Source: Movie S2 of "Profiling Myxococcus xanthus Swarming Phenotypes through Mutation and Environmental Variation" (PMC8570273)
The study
The authors film and measure swarms (surface biofilms) of the predatory bacterium Myxococcus xanthus, wild type and 50 single-gene insertion-disruption mutants, on 0.4%, 1.0% and 1.5% agar and on a lawn of prey E. coli, to find features that distinguish strains.

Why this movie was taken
It compares four strains in what appears to be the prey assay (inferred from the strain labels; the caption gives no details). Panels: DK1622, wild type (top left); Mxan_7440 (epsI/nla24, NtrC-like activator; top right); Mxan_0213 (one-component regulator; bottom left); Mxan_1128 (frgC, NtrC-like activator; bottom right). Bright field, no fluorescent marker. In this assay, 2 µl of M. xanthus is spotted on a dried E. coli spot on 1.5% agar without added nutrients, kept 2 h at 32°C, then imaged every 60 s for 25 h with the swarm edge in view. The span and frame interval of this file are not stated; no clock or scale bar is visible.

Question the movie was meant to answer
How does each swarm edge behave on prey, what patterns, if any, appear within the swarm, and do the strains differ?

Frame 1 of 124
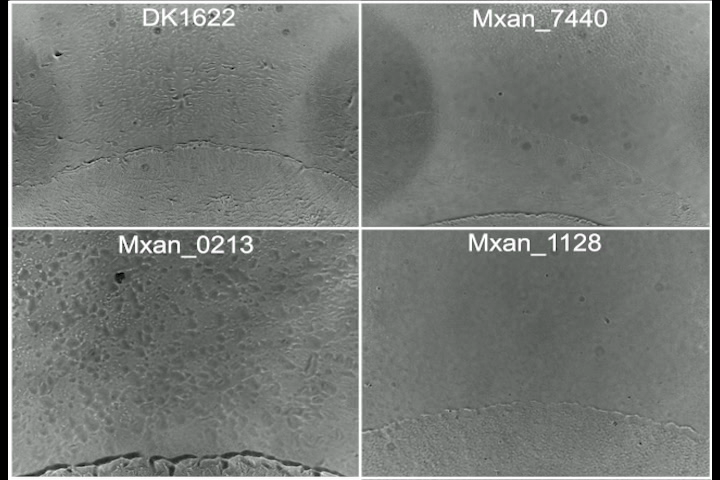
Each panel probably shows a predator colony meeting its food: a dense swarm of rod-shaped *M. xanthus* inside the curved margin, with a dried lawn of *E. coli* beyond it. From other work, the predator cells advance by gliding on adhesion complexes and by pulling with type IV pili, which grip exopolysaccharide on neighbouring cells. They kill prey largely by contact and take up what the lysed cells release. Periodic reversals, timed by the Frz system, let cells in contact synchronise into travelling ripples, often over prey. With no added nutrients, prey is the main food, so the assay asks how losing one regulator alters invasion and collective order.

At the start, every strain has a definable front but no evident ripple bands. Wild type has a thin, ragged margin with fine wrinkling on both sides, whereas Mxan_1128 has a scalloped edge around a finely granular interior. The Mxan_7440 margin is smoother and barely in view. Mxan_0213 has a thick, fissured rim, perhaps from cohesive, piled-up cells, facing a patchy lawn. That patchiness could be uneven drying of prey or early lysis; one frame cannot decide. Because the fields may be placed differently, front position does not yet measure swarming ability.

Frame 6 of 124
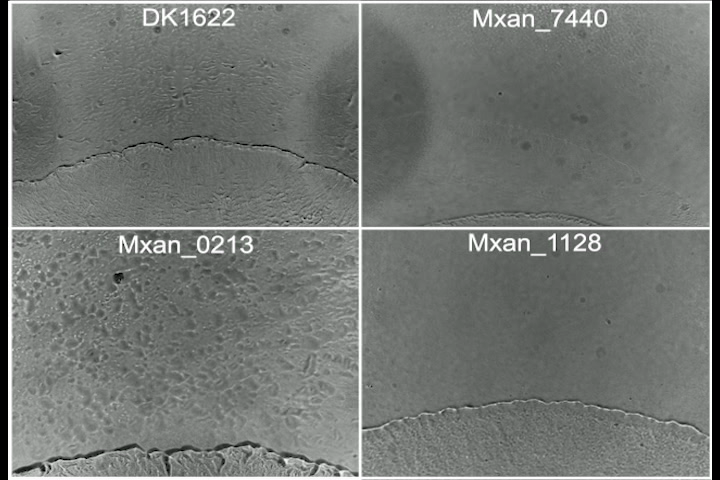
Three of the swarms have begun to push into the prey, though only slightly. The Mxan_0213 front gains most, wild type rather less and Mxan_1128 least of the three, while Mxan_7440 does not measurably move. Wild-type and Mxan_1128 margins turn from ragged outlines into more continuous rims, probably as cells gather at the edge, held together by pili and exopolysaccharide. Focus and illumination also shift at this step, so part of that sharpening may be optical. Behind the wild-type front, only the strip nearest the edge looks finer and smoother; the coarse wrinkles deeper in the swarm persist and probably date from drying of the spot.

Mxan_0213 advances as thick lobes separated by radial fissures, which fits a cohesive mass moving as blocks rather than as loose cells. The prey patches ahead of it keep their shapes and positions, favouring uneven drying over early lysis and suggesting that no killing has spread ahead of contact. No ripples are evident in any strain yet.

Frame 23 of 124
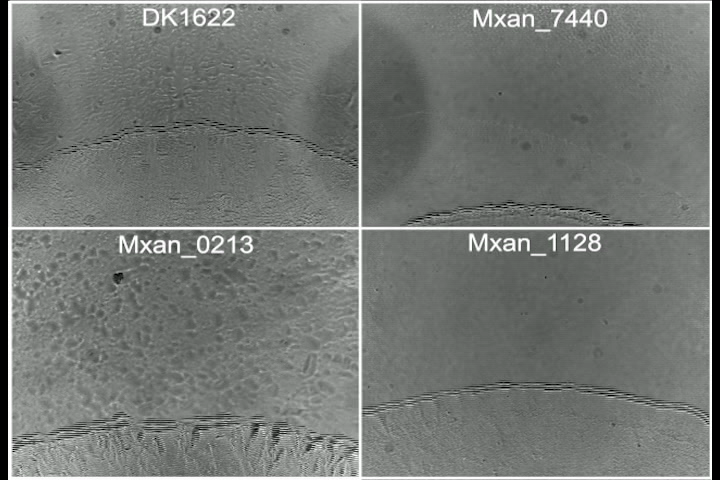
All four swarms are now invading the prey as continuous fronts, so none of these mutations abolishes collective advance. Mxan_0213 has gained most ground, wild type and Mxan_1128 about equal, smaller distances, and Mxan_7440 least. The doubled edges are video interlacing, not two waves of cells.

Mxan_7440, nearly static before, has turned its thin rim into a thicker, lobed margin and left an inner line behind it, probably the original spot edge. EpsI/Nla24 is essential for exopolysaccharide synthesis, and exopolysaccharide stimulates pilus retraction (PMC4877007), so weak pilus-driven movement could explain the slow start, though starting conditions could contribute.

Wild-type cells make their first short stacks of fine parallel ridges just behind the crest, while coarse wrinkles persist deeper. Mxan_1128 has smoothed its scallops and lost much of its interior granularity, probably as cells spread and align; faint radial streaks appear on one flank. Mxan_0213 has replaced its few deep fissures with many radial folds, suggesting a cohesive layer remodelling as it advances. Prey patches persist until the front reaches them, again favouring contact-dependent killing. No strain shows clear travelling ripples yet.

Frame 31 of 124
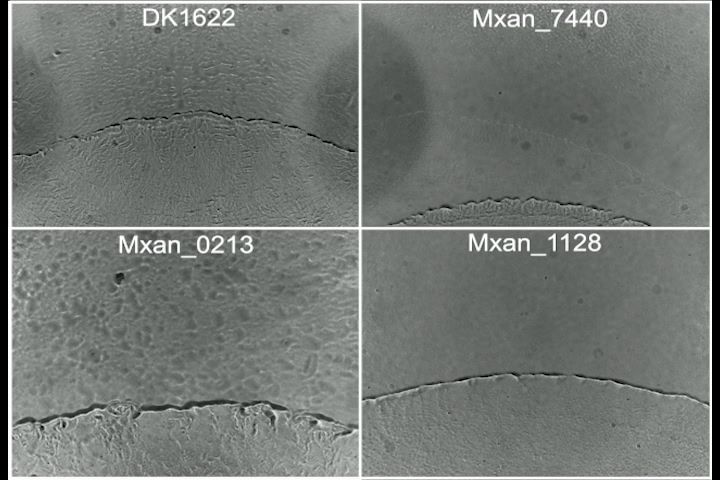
The four swarms keep eating into the lawn as intact sheets, in the same order: Mxan_0213 gains most, wild type and Mxan_1128 somewhat less, Mxan_7440 least. Mxan_7440 cells are leaving their inner line in place while the lobed rim moves outward, which strengthens the reading of that line as the original spot edge. The widening band between is ribbed radially, probably by side-by-side groups of cells pushing out.

The Mxan_0213 layer is still remodelling: its long radial folds have broken into shorter, tangled creases near the edge, with smoother swarm behind. One bulge first led the front, then crumpled into a knot as its neighbours drew level, perhaps because cells piled up there faster than they could spread.

Wild-type cells extend their short, fine parallel ridges into more patches behind the front. These could be aligned cell groups or the beginnings of ripples, but no crest can be followed travelling, so rippling remains unproven. Mxan_1128 stays comparatively smooth and featureless.

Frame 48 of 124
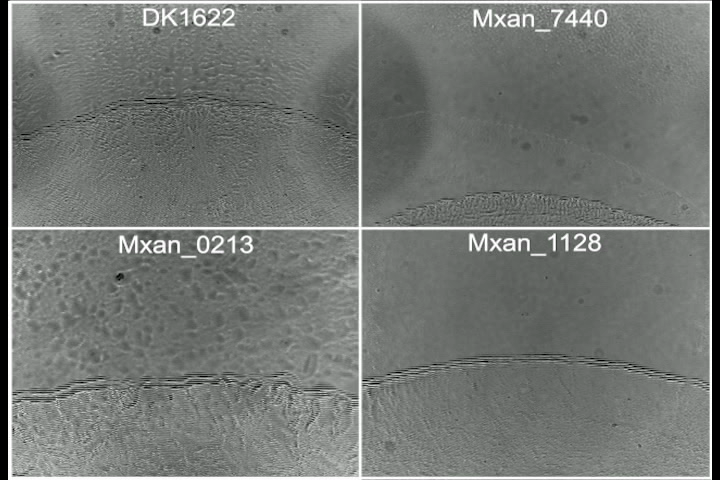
All four swarms keep moving into the prey without breaking up. Mxan_0213 again gains most and Mxan_7440 least, while Mxan_1128 now gains about as much as wild type or slightly more. Steady progress fits predators refuelling on prey at the edge, though feeding itself is not visible.

Wild-type ridges now cover much of the interior, fanning out from below the crest of the front. They rearrange between frames, so the cells are moving collectively, but no crest can be followed and interlacing adds false stripes; ripples remain likely but unproven.

The Mxan_0213 front carries its crumpled knots forward with it, so they belong to a cohesive swarm layer rather than to obstacles in the lawn. Short creases now extend deeper behind them. Mxan_1128 closes a small notch at its crest and extends radial streaks, probably as neighbouring cells fill gaps and align outward. Mxan_7440 widens its ribbed band, so its movement is slow but still coordinated.

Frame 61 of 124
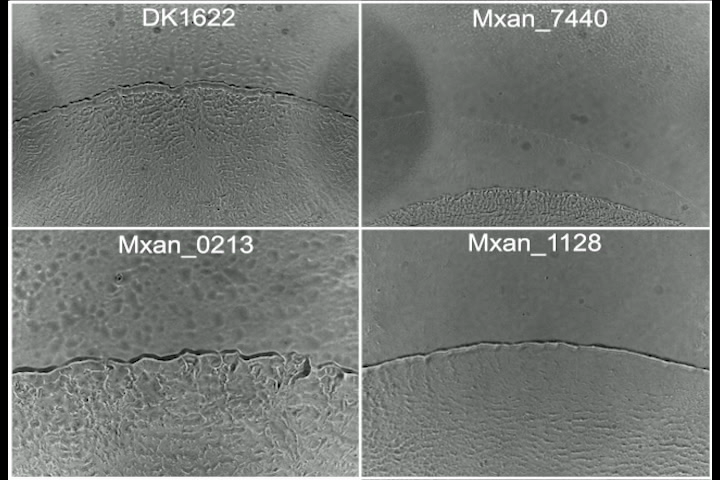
Mxan_1128 cells have now organised their interior into bands parallel to the front, starting well behind it and becoming clearer through the interval. Only radial streaks mark the zone nearer the edge. The bands probably are ripples: in modelling and experiment, side-to-side contact that triggers reversals, promoted by prey macromolecules, synchronises cells (PMC3459850), which would favour bands over ground already invaded. Crest movement still cannot be followed, so buckling of the layer remains possible. Disrupting *frgC* does not prevent banding.

Wild-type ridges persist in cleaner frames, so they are not just interlacing, and they coarsen into a branching network. A narrow smooth shelf now separates that network from the leading edge beside the crest, perhaps a thinner layer of newly arrived cells that has not yet built relief. Mxan_0213 again advances furthest; its tangled creases thicken behind the edge, with short bands parallel to the front deeper in. Wild type and Mxan_1128 gain similar ground. Mxan_7440 creeps forward, its radially ribbed band now more net-like.

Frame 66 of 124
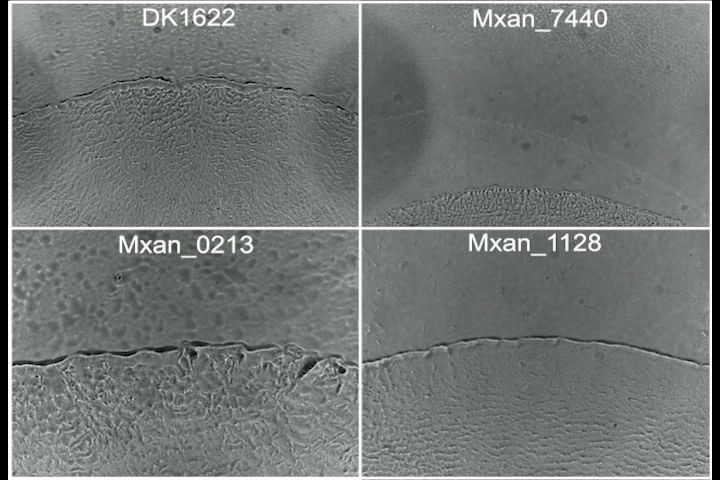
The Mxan_0213 swarm is smoothing its leading edge as it eats into the lawn, again gaining the most ground. Along one flank, lagging stretches have caught up with the lobes ahead of them, leaving a straighter front. Cell-cell cohesion through pili and exopolysaccharide probably helps the gaps close. The central knot still travels with the front, but the large one on the other flank has hardly advanced and has opened into a wedge as the edge beside it moves on, so not every knot is carried forward. Behind the front, finer tangled creases now cover the short parallel bands, so that order was not stable.

Mxan_1128 keeps its bands as it advances, but they have rearranged. The movie updates in jumps, so crests cannot be matched and ripples remain unproven. Slender marks also become clear in its lawn, detached from the swarm. Wild type gains a similar distance with its ridge network intact, though a notch at its crest has sharpened, probably because neighbouring groups advance unevenly. Mxan_7440 scarcely moves, and its inner texture repeats almost exactly while the other swarms redraw theirs, so its pattern has largely set.

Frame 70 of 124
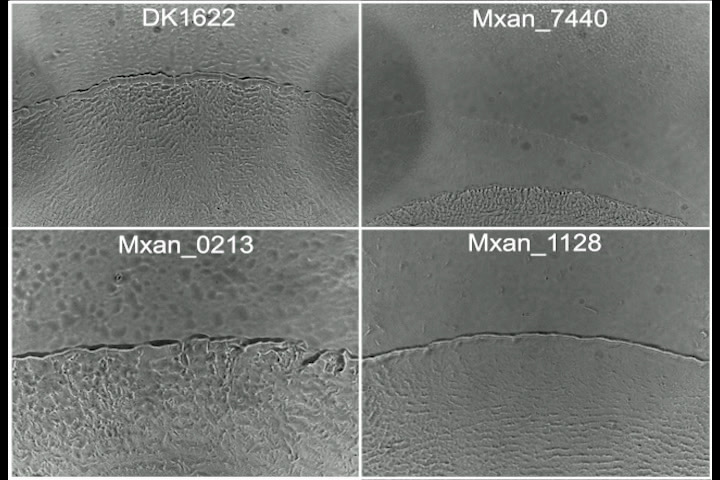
The swarms repair irregularities in their fronts as they move further into the prey. Wild-type cells have filled the notch at their crest, so the uneven advance there was temporary. Mxan_1128 has likewise lost the small folds on one flank of its rim. Neighbouring cells probably spread into such gaps while cohesion keeps the edge continuous.

Mxan_0213 still gains most ground. Its central knot has opened out into thin radial creases, suggesting that the piled-up layer can relax as it spreads. The flank wedge has narrowed and moved outward to become a step in the edge, so its earlier lag was not permanent anchoring. Faint bands parallel to the front show again deep inside.

Mxan_1128 keeps its bands deeper in, clearest on one side, but their pattern changes in a single jump, so travelling crests remain unproven. Slender marks in its lawn lie detached from the swarm and may be crystals rather than scouting cells. Mxan_7440 barely changes.

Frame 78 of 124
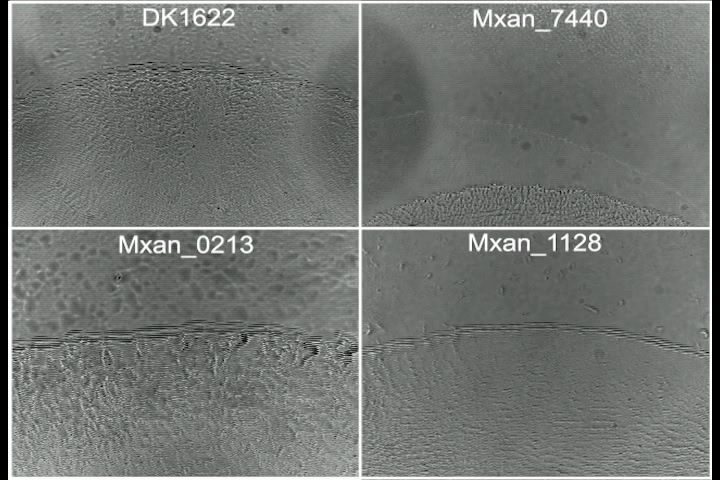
The three faster swarms advance into the prey again, Mxan_0213 ahead, while their layers reorganise. In Mxan_0213, the deep crease at the central knot shortens into a small hook as the edge beside it rounds off. Fresh dark folds form just beside it, and short creases radiate from one spot behind the front. Smoothing is therefore not one-way: the cohesive layer probably buckles anew wherever cells arrive faster than they can spread. Prey patches ahead stay fixed, so visible clearing still seems to need contact.

Mxan_1128 keeps a smooth rim, and its bands parallel to the front persist; they look thinner only where interlacing mixes two images. The detached marks in its lawn multiply and thicken without moving, as crystals would and scouting cells would not. Wild type keeps its ridge network while its crest becomes more broken. Images are too far apart to follow crests. Mxan_7440 barely advances, and its ribbing stays almost unchanged from image to image while the other swarms redraw theirs completely. That fixed pattern argues against rippling in this strain and for cells that rearrange little behind the rim.

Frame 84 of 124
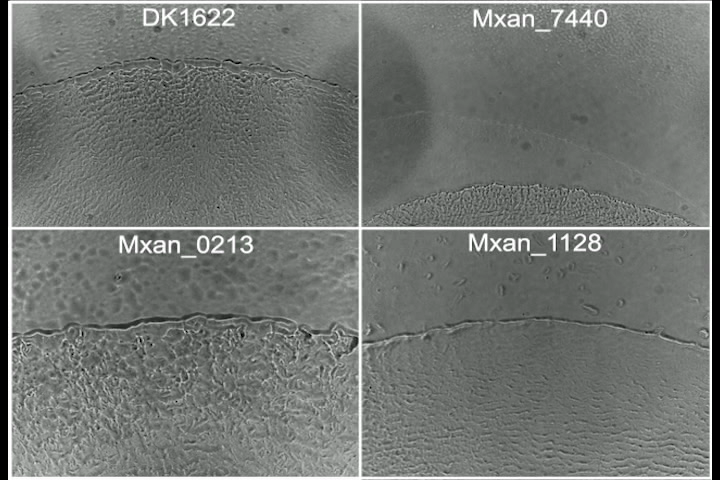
The three faster swarms keep advancing as cohesive sheets, Mxan_0213 clearly faster than Mxan_1128 or wild type, while the cells behind their fronts stay organised. Mxan_0213 cells nearly fill the dark gap on one flank and outrun the small hook near the centre, which shrinks and now lies inside the swarm. Folds can thus form at the edge and then relax into the interior, probably as cells spread from crowded places into gaps. The creases behind this front become net-like, whereas deeper ones stay short and tangled.

Mxan_1128 keeps clear wavy bands parallel to its front, with faint ones now nearer the rim, and the marks in its lawn go on enlarging. Wild-type ridges line up into short arcs along one flank, behind a coarser network at the crest. Both patterns suit rippling, but buckling of a compressed layer would look similar and no crest can be followed. Mxan_7440 hardly moves, so its motility lag persists with prey directly ahead, and its ribbing stays in place.

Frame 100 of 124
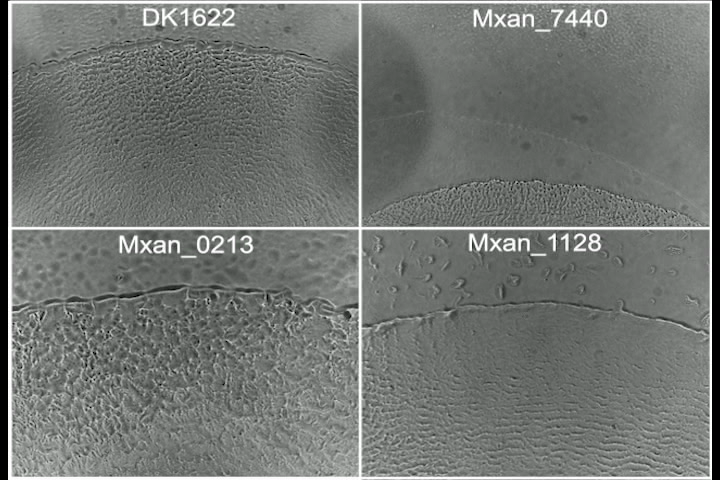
All four fronts hold their own steady pace: Mxan_0213 gains about one and a half times as much ground as wild type or Mxan_1128, while Mxan_7440 creeps only slightly. A cleft opens near the Mxan_0213 crest and then closes to a radial crease, so its cohesive layer keeps buckling and relaxing as it spreads. Behind the front, creases form a wider net around dark islands. These may be local pile-ups, but they resemble the lawn's patches in size, so leftover prey could shape them.

In the Mxan_1128 lawn, detached marks multiply and enlarge in place faster than before, supporting crystals over scouting cells. They may form as the agar dries or as ammonium from digested prey precipitates. The rim folds at one, passes it and reaches another, so these obstacles bend the sheet without stopping it. Its deeper bands end the interval with stronger relief but no better alignment, and finer bands appear nearer the rim in some images. Wild-type ridges align into more continuous arcs. Both patterns fit rippling, though no crest can be followed. Mxan_7440 keeps its ribbing fixed.

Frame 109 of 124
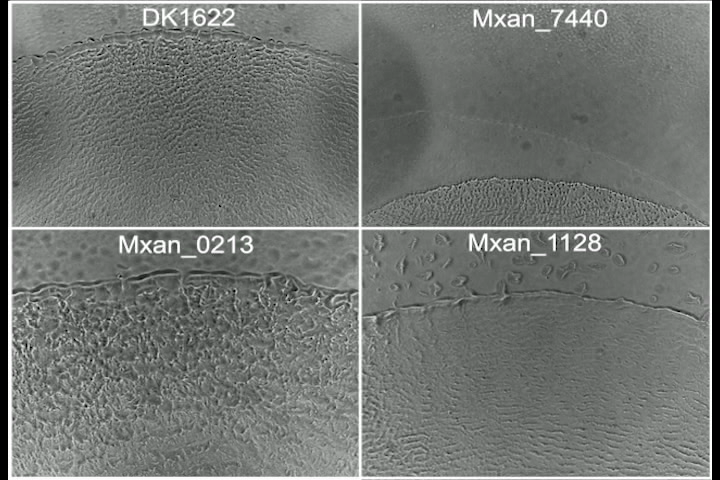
The swarms keep invading in the same order and at nearly the same pace: Mxan_0213 gains about one and a half times as much as Mxan_1128 or wild type, and Mxan_7440 again creeps.

The Mxan_0213 layer keeps remodelling as it spreads. Its net of dark islands gives way to finer, tangled creases, which makes leftover prey a less likely cause and favours shifting pile-ups of cells. A narrow, smoother zone opens behind much of the rim, perhaps where freshly advanced cells lie flatter, like the shelf already seen in wild type, while the radial crease at the crest lengthens and notches the edge.

Mxan_1128 leaves behind one fold at its rim and forms another at a detached mark farther along, again bending around obstacles. Its deep bands lose some relief but keep their direction, curved swirls appear on one flank, and fine bands now lie close behind the crest, so banding is reaching younger ground. Wild-type ridges remain as arcs. Spreading synchrony could explain both patterns, but successive images are too far apart to follow crests.

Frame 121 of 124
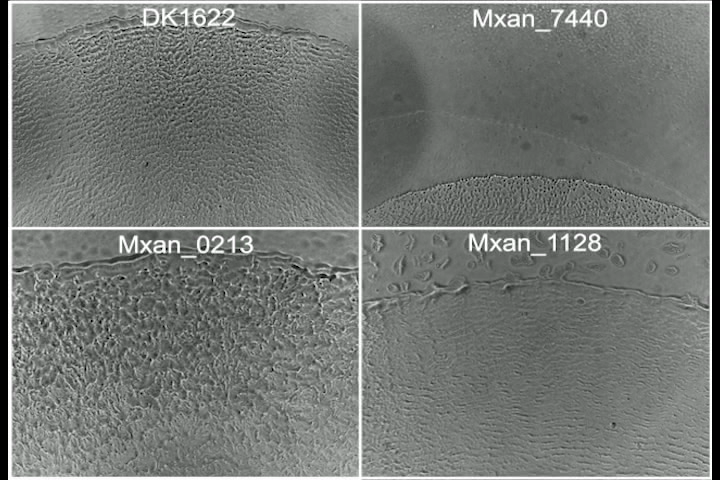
Mxan_0213 again gains the most ground, especially along one flank, with wild type and Mxan_1128 well behind and Mxan_7440 barely creeping. The Mxan_0213 layer closes the radial crease at its crest, opens new clefts farther along, then mostly seals those too. Dark folds remain where a lagging stretch steps back from its neighbour. Cohesion probably keeps healing the sheet while uneven advance keeps buckling it.

Mxan_1128 cells now form fine bands parallel to the front almost up to the rim, whereas the earliest bands lay well behind it; the swirls on one flank give way to a finer texture. If these are ripples, synchrony has spread to recently invaded ground, perhaps helped by lysed prey, but crests still cannot be followed. Its rim keeps folding where it meets the detached marks. Wild-type cells consolidate their ragged edge into a more continuous rim, with a smooth shelf behind it and arcs and network intact farther in. Mxan_7440 cells keep the same ribs and dark spots in place, so their pattern is standing, not travelling.

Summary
*M. xanthus* rods move as a cohesive sheet, probably killing *E. coli* on contact and using released nutrients to fuel further invasion. The study's companion movie shows this same wild-type swarm labelled as prey, 25 h, so the 29 distinct images here are probably about 50 minutes apart. By frame 23 all four swarms had continuous advancing fronts, and none broke up. Wild type and Mxan_1128 advanced almost equally and steadily, and Mxan_0213 about 1.5 to 1.6 times as far, also steadily. Mxan_7440 stood still at first, advanced, then slowed after about frame 31 and covered about a third as much.

Wild-type cells formed fine ridges by frames 15 to 24, a branching network by 61 and arcs by 100, with a smooth shelf behind the edge from about frame 45. Mxan_1128 bands parallel to the front were clear deep inside by frame 57 and nearly reached the rim by 121. Mxan_0213 replaced a fissured rim (frame 1) with tangled creases and repeatedly buckled and resealed its edge. Mxan_7440 built a ribbed band by frame 31 that became net-like, then stayed fixed. No mature fruiting bodies were recognisable.

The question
The movie answers partly. Edge behaviour is clear: wild type has a ragged but continuous rim, Mxan_0213 a thick, buckling one, Mxan_1128 a smooth rim that later folds at obstacles, and Mxan_7440 a lobed, slow one. Interiors differ too. The wild-type, Mxan_1128 and Mxan_0213 patterns are redrawn between successive images, whereas the Mxan_7440 pattern repeats almost exactly from about frame 61. The bands suit predatory rippling, and wild type filmed on 1.0% and 1.5% agar without prey shows flares and no such bands. Cells in predatory ripples reverse every few minutes (PMC3459850), so travelling waves cannot be followed here and remain unproven. One swarm per strain, visibly different lawns and no scale bar mean that differences cannot be firmly assigned to the genes; the speed comparison assumes equal magnification.

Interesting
1. Detached marks become clear in the Mxan_1128 lawn ahead of the swarm by frame 66, multiply and enlarge to the end, and fold the rim on contact. They may be crystals, perhaps from ammonium released during digestion, meaning chemistry changes beyond contact; simple drying is an alternative. Low confidence on cause. Test: prey-only plates, pH dye and Raman spectroscopy.

2. Mxan_1128 bands begin deep and spread toward the rim from about frame 75. Lysed prey material may build up until cells synchronise reversals. Good confidence in the spread, low in the cause. Test: track labelled cells at 60 s intervals, add prey lysate, and compare a *frz* mutant.

3. Mxan_7440 slows as its ribs and small dark spots set in place, the spots becoming more distinct from frame 79. EpsI/Nla24 is essential for exopolysaccharide synthesis (PMC4877007), so its cells may lack the matrix that pili pull on and rearrange little. Yet gliding is the main driver of prey invasion in other work (PMC8460266), so loss of pilus-driven movement alone may not explain the lag. The spots could be small aggregates or gaps. Moderate confidence in the fixed pattern, low in the cause. Test: track fluorescent cells, add back exopolysaccharide, complement *nla24*, and score the two motility systems separately.

